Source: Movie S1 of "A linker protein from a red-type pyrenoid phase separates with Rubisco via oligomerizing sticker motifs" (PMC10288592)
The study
The authors look for proteins associated with Rubisco in the marine diatom Phaeodactylum tricornutum, and study one candidate, the repeat protein PYCO1, in living cells and as purified protein in the test tube.

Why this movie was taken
It is a FRAP (fluorescence recovery after photobleaching) experiment in live cells. The cells carry an episome encoding PYCO1 fused to cyan fluorescent protein (ECFP), under the FcpB promoter; ECFP signal reports where the tagged PYCO1 is. A small region (0.25 µm²), aimed at the tip of the fluorescent compartment, was bleached; the caption gives 458 nm and 405 nm for imaging and bleaching. Cells were then followed for 25 s. According to the caption, the ECFP channel is shown first, then the brightfield channel, one after the other; the two frames checked (0 and 25 sec) are both greyscale brightfield. A clock in seconds is printed at top left; whether 0 sec is before or just after the bleach is not stated. Scale bar 5 µm.

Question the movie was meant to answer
Does the fluorescence of tagged PYCO1 change in the bleached region during the 25 s, and if so, how?

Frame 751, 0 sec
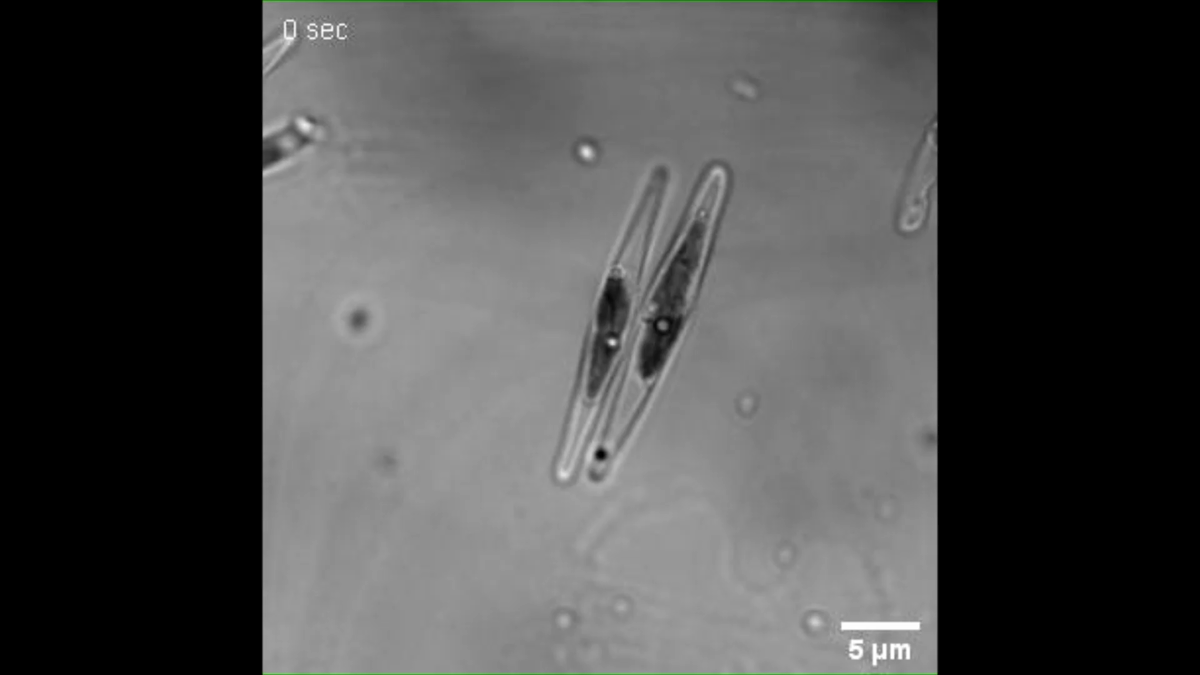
These are living *Phaeodactylum tricornutum* cells, whose plastids house the photosynthetic machinery. In this diatom, Rubisco is known to be condensed in a pyrenoid, a region of the plastid stroma with no bounding membrane of its own, surrounded by stroma thylakoids and traversed by pyrenoid-penetrating ones (PMC11142338). Inorganic carbon is pumped inward and released there as CO2, helping this slow enzyme favour CO2 over O2. PYCO1 is being tested as a Rubisco partner. Bleaching ECFP near one tip asks whether PYCO1 molecules move: mobile protein would carry unbleached ECFP into the spot within seconds, while a rigid assembly would leave it dim.

Two spindle-shaped cells, each about 20 µm long, lie side by side and look intact. Each holds an elongate plastid in its middle, dark probably because chlorophylls and fucoxanthin absorb the light. The round refractile bodies against the plastids are probably lipid droplets; the clear arms are probably largely vacuole, and one contains a dense granule of unknown composition near its tip.

Brightfield does not show the pyrenoid, but the ECFP record at the same clock time shows PYCO1 filling one rod inside each plastid, about 0.7 µm wide and roughly 6.5 µm long in the larger cell and 5 µm in the smaller. That shape fits an elongate pyrenoid, though Rubisco itself is not labelled here. Both rods are unbroken, so the movie starts before the bleach.

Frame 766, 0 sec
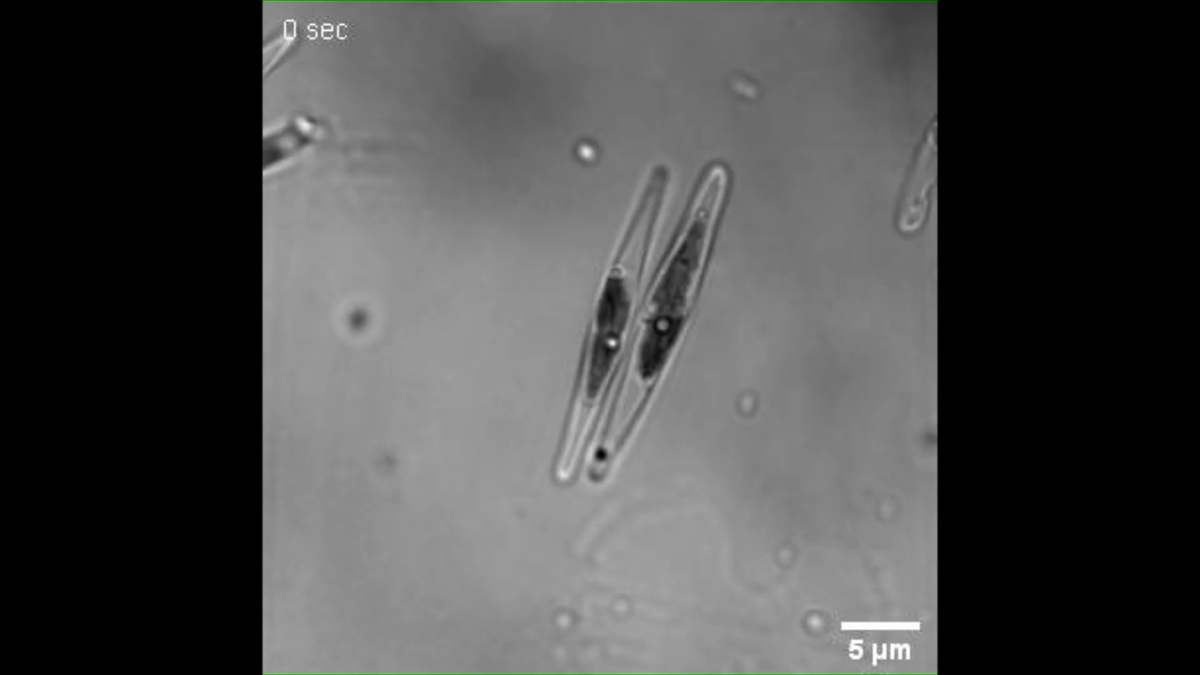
Neither cell visibly changes over this half-second, during which the clock still reads 0 sec. Both stay in place, and their plastids, presumed lipid droplets and the dense granule near one tip keep the same positions. That matters for the experiment, because a shift of even half a micrometre by passive drift or flow would carry the compartment out of a 0.25 µm² bleach spot and could mimic loss or recovery of ECFP.

Still organelles do not imply still proteins. A freely diffusing protein of this size class would typically cross such a spot in well under a second, whereas one held by many weak contacts in a dense compartment could take seconds or longer, and one locked in a solid might barely exchange. With nothing bleached yet, neither channel can say which of these applies to PYCO1.

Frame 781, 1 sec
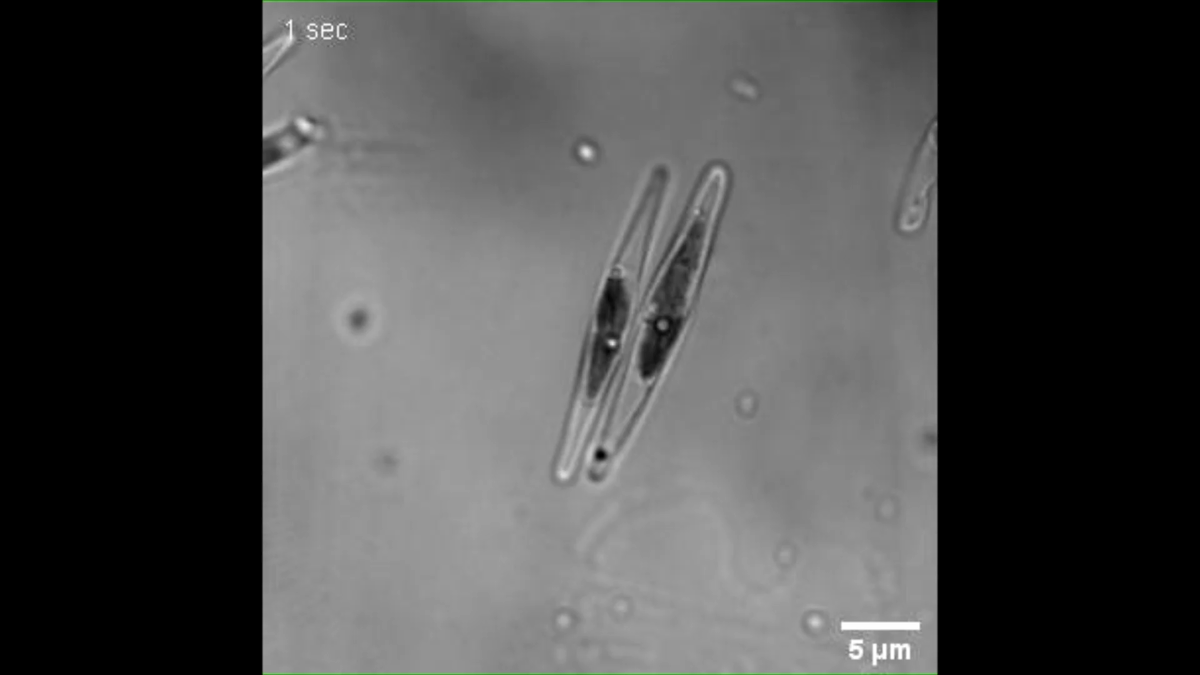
Both cells hold their position through the first second of clock time, and their plastids, the large presumed lipid droplets and the dense granule near one tip stay put. The PYCO1 rods are still unbroken in the ECFP record, so this stillness is part of the pre-bleach baseline.

One small granule is an exception. At the tapered end of the plastid in the larger cell, it jumps about 0.4 µm toward the cell's side within half a second and turns from a dark-rimmed spot into a plain bright one, so it probably moved in depth as well. The cell outline and plastid around it do not move, which makes a focus change of the whole field unlikely. This fits a small body jostled in fluid cytoplasm, by thermal motion or brief motor-driven transport; a single step cannot separate these. Either way, it says nothing about PYCO1 mobility inside the plastid.

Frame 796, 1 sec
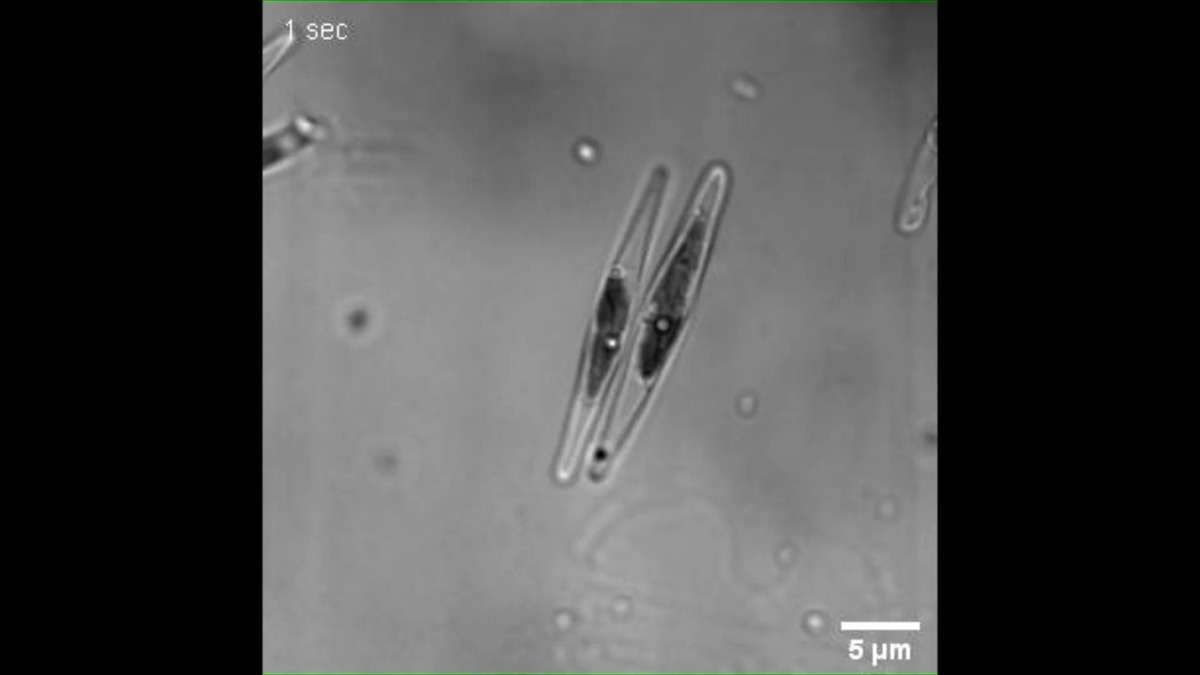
Neither cell visibly changes within this half-second. The outlines, plastids, presumed lipid droplets and dense granule near one arm tip keep their positions, and the small granule that has just jumped at the plastid's tapered end makes no further step. That neither confirms nor rules out jostling, but it gives no sign of sustained, directed transport.

The cells' stillness fits their form. Gliding in *P. tricornutum* is known mainly from the oval form, which bears a silica valve with a raphe, the slit through which diatoms secrete adhesive mucilage for traction. Spindle-shaped cells like these generally lack that valve, so passive drift or flow is the likelier threat to the bleach spot, and neither shows here. So far, whole-cell movement is an unlikely source of any ECFP change.

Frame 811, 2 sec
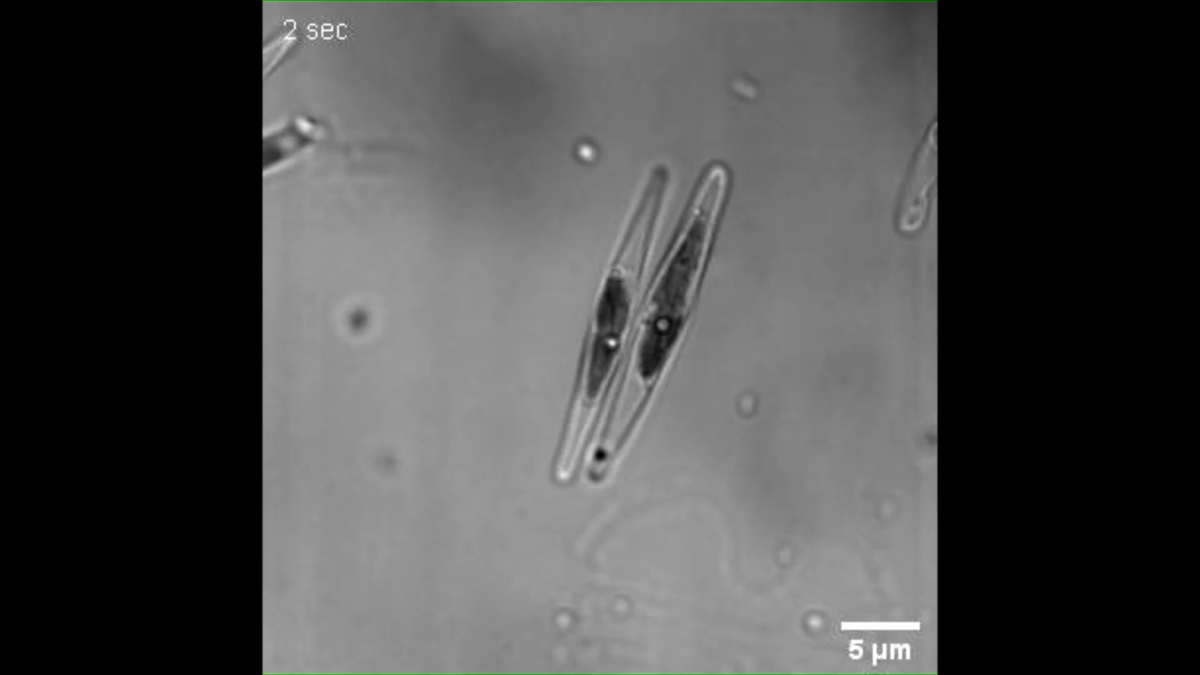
Both cells stay anchored into the second second, with their outlines, plastids, large presumed lipid droplets and the dense granule near one arm tip unmoved. A free particle beside them is also still, so there is no sign of flow pushing the cells, though it may simply be stuck to the glass.

The small granule at the larger cell's plastid tip has now held its place for about a second after its jump. It may be confined in a thin layer of cytoplasm between plastid and vacuole, but a tether would look the same.

The ECFP record at this clock time still shows an unbroken PYCO1 rod in each plastid, so the bleach has not happened. With the plastid steady to within a few hundredths of a micrometre, displacement of the whole compartment is an unlikely explanation for whatever ECFP does once the spot is struck.

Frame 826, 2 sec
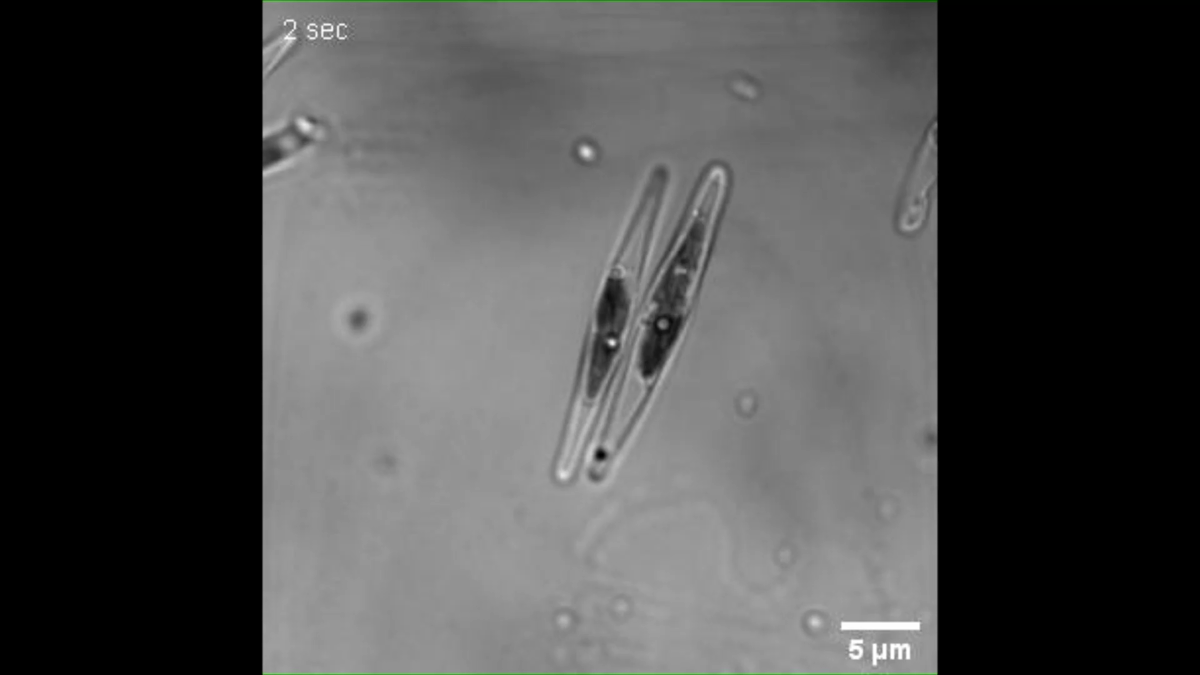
The bleaching pulse has just struck the larger cell. A sharp pale patch, roughly 0.8 by 0.4 µm, appears abruptly inside its plastid, between the large presumed lipid droplet and the tapered end. In the ECFP record the same half-second turns a 0.3 µm² spot on the PYCO1 rod dark, and the two sites coincide to within 0.1 µm. The match in place and time makes an unrelated body coming into focus unlikely. The pale patch could be laser light reaching the brightfield detector, or plastid pigment losing absorbance; stray light should vanish at the next exposure, while destroyed pigment should stay pale.

ECFP in the spot drops to about 23% of its earlier brightness. The bleach falls slightly inward of the rod's end: a stub of PYCO1 about 0.4 µm long survives beyond it, at about three-quarters of its former signal, so unbleached protein now flanks the spot on both sides. The rest of the rod and the smaller cell's rod do not dim. The cell outlines and plastids otherwise hold still, with no gross sign of damage.

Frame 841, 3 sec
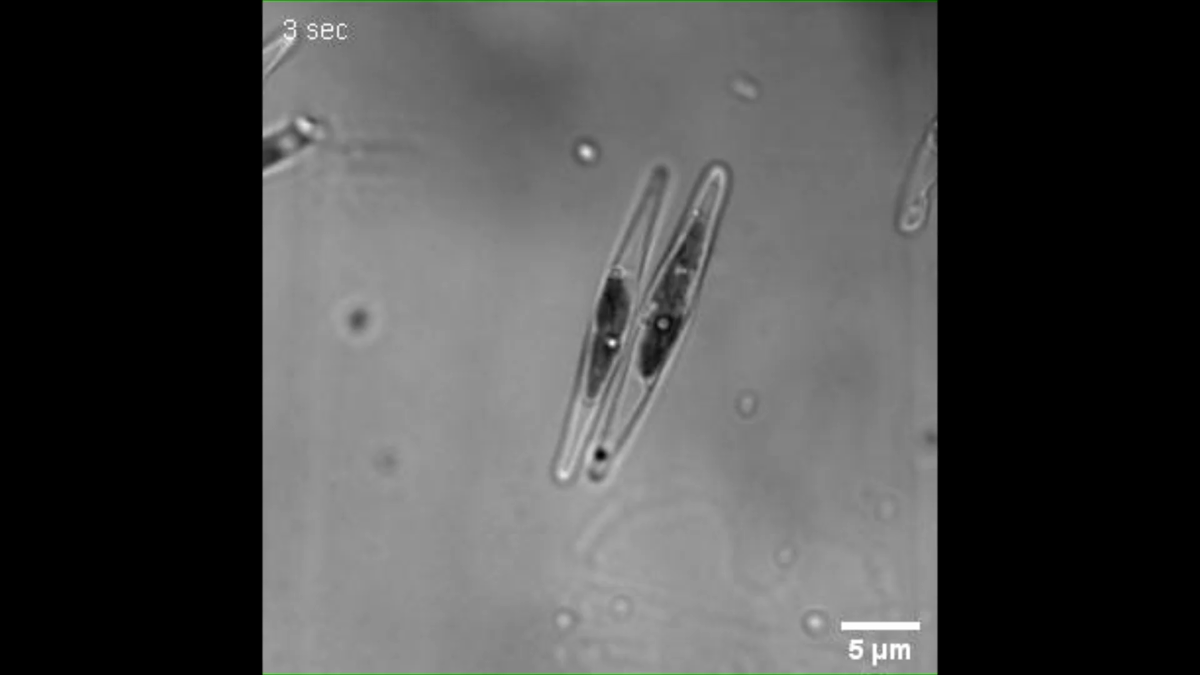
The plastid of the larger cell keeps its pale patch into the third second, at the same site and nearly the same contrast. A brief flash of stray laser light would have vanished by this new exposure, so that explanation now looks unlikely. Lasting local change at the bleach site fits better: probably the pulse destroyed chlorophyll or fucoxanthin, or altered the membranes holding them.

If pigment was lost, it should not refill quickly, because it sits in protein complexes in thylakoid membranes. PYCO1 is a separate question, since it could exchange within the compartment while the patch stays pale. The ECFP record answers for this moment: the spot is as dark as just after the pulse, so half a second has brought in no measurable unbleached PYCO1. A freely diffusing protein would already have refilled it. The cells, their droplets and the dense granule show no clear movement, and there is no sign of wider injury.

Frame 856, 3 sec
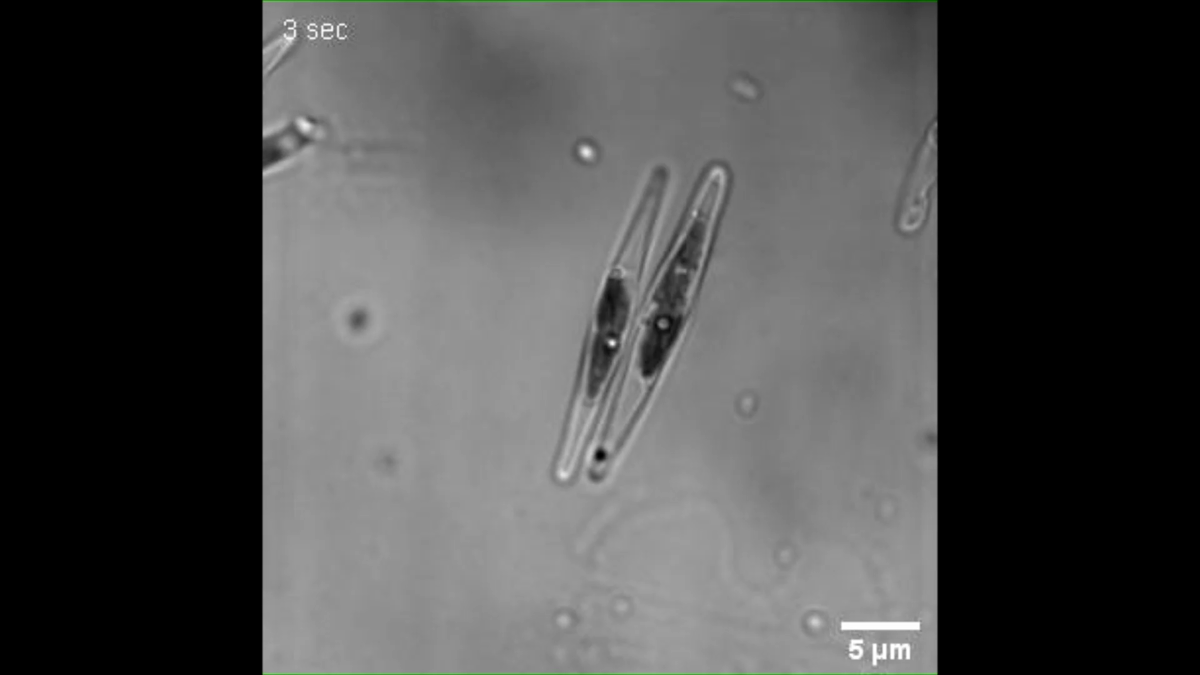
The larger cell's plastid keeps its pale patch about a second after the pulse, in a fresh exposure that shares the 3 sec label, and neither cell visibly moves. The patch has lost roughly a tenth of its contrast, a small change that may be the start of a relaxation in the struck thylakoids or only a slight focus difference.

The position of the bleach matters for PYCO1. The dark spot spans the rod's width, so unbleached protein can enter only along its length: from the long rod on one side, and from the short surviving stub at the tip on the other. That makes a simple exchange slower than at a central spot in a wide compartment, yet both edges are within about 0.3 µm of its middle. In the ECFP record the spot is still near a quarter of its original brightness, and the stub has not blended with it.

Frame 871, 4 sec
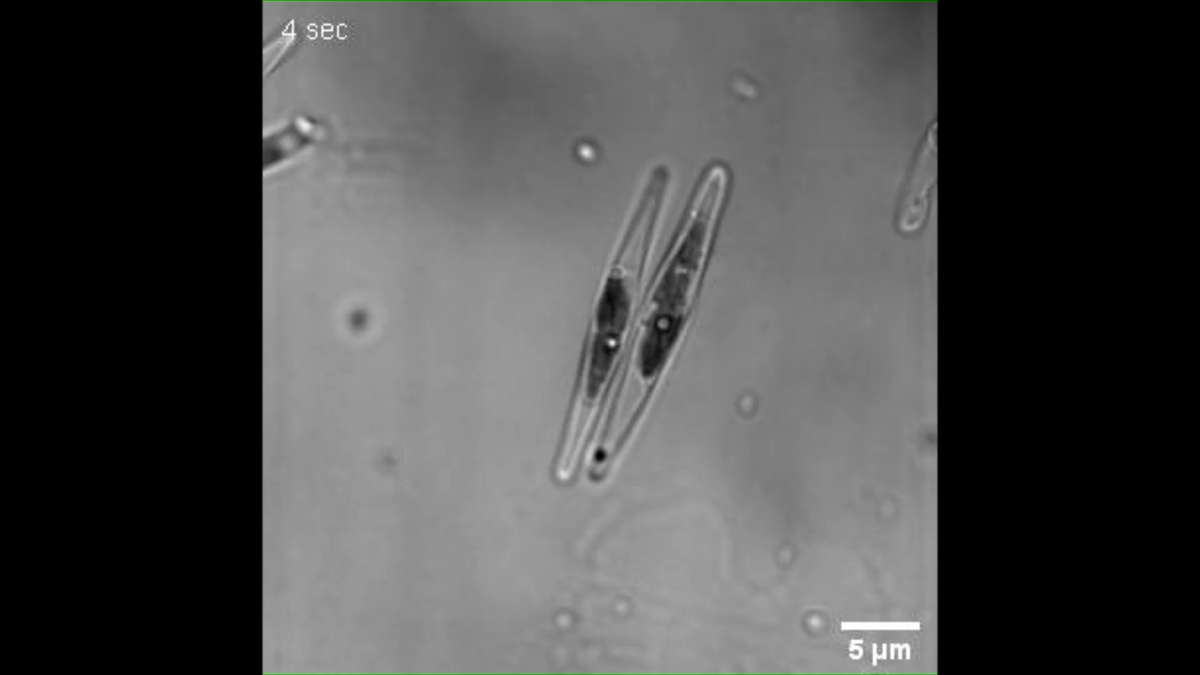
The larger cell's plastid keeps its pale patch into the fourth second, slightly softer in contrast but not wider or displaced. About a second and a half after the pulse, that argues against a loose body drifting through focus, and against damage spreading through the plastid. It fits local pigment loss or membrane change where the beam passed.

Thylakoids within and around the target are a likely source. The *P. tricornutum* pyrenoid is traversed by penetrating thylakoids and surrounded by stroma thylakoids (PMC11142338), so a focused beam aimed at it would also hit pigmented membrane. In other thylakoids, chlorophyll-binding proteins diffuse slowly, so little refilling would be expected yet.

PYCO1 need not follow the pigment, but in the ECFP record the spot remains at about a fifth to a quarter of its original signal. With both cells still in place, drift is not hiding a recovery.

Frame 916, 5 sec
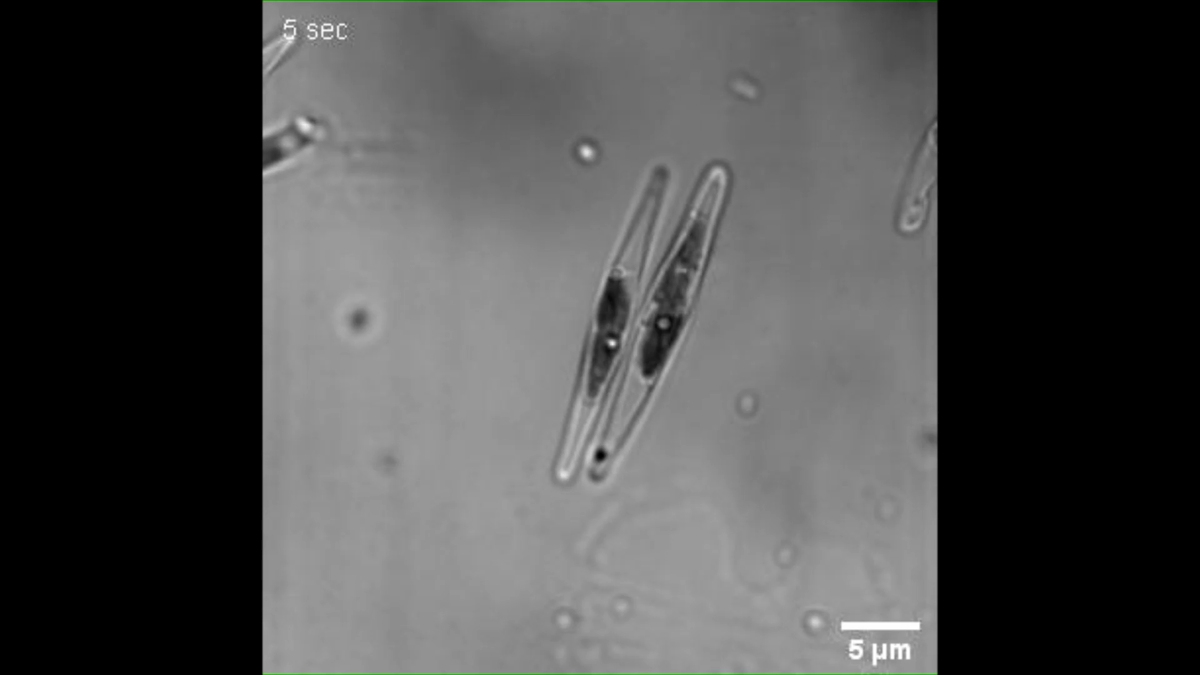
Both cells keep their internal arrangement into the fifth second. The patch in the larger cell's plastid persists about three seconds after the pulse, at roughly four-fifths of its first contrast, and the ECFP spot over the same site stays dark. The tagged PYCO1 is therefore not exchanging freely along its rod on this time scale.

The dense granule near the arm tip says something about the cell interior. A free body of its size, about 0.7 µm, would typically wander by around a micrometre per second in watery vacuolar sap, yet this one has stayed within about 0.05 µm from the start. It is therefore probably held in cytoplasm, tethered, or wedged in the narrow tip rather than floating in the vacuole. That constraint acts on a large body outside the plastid and is not the reason PYCO1 is slow inside it.

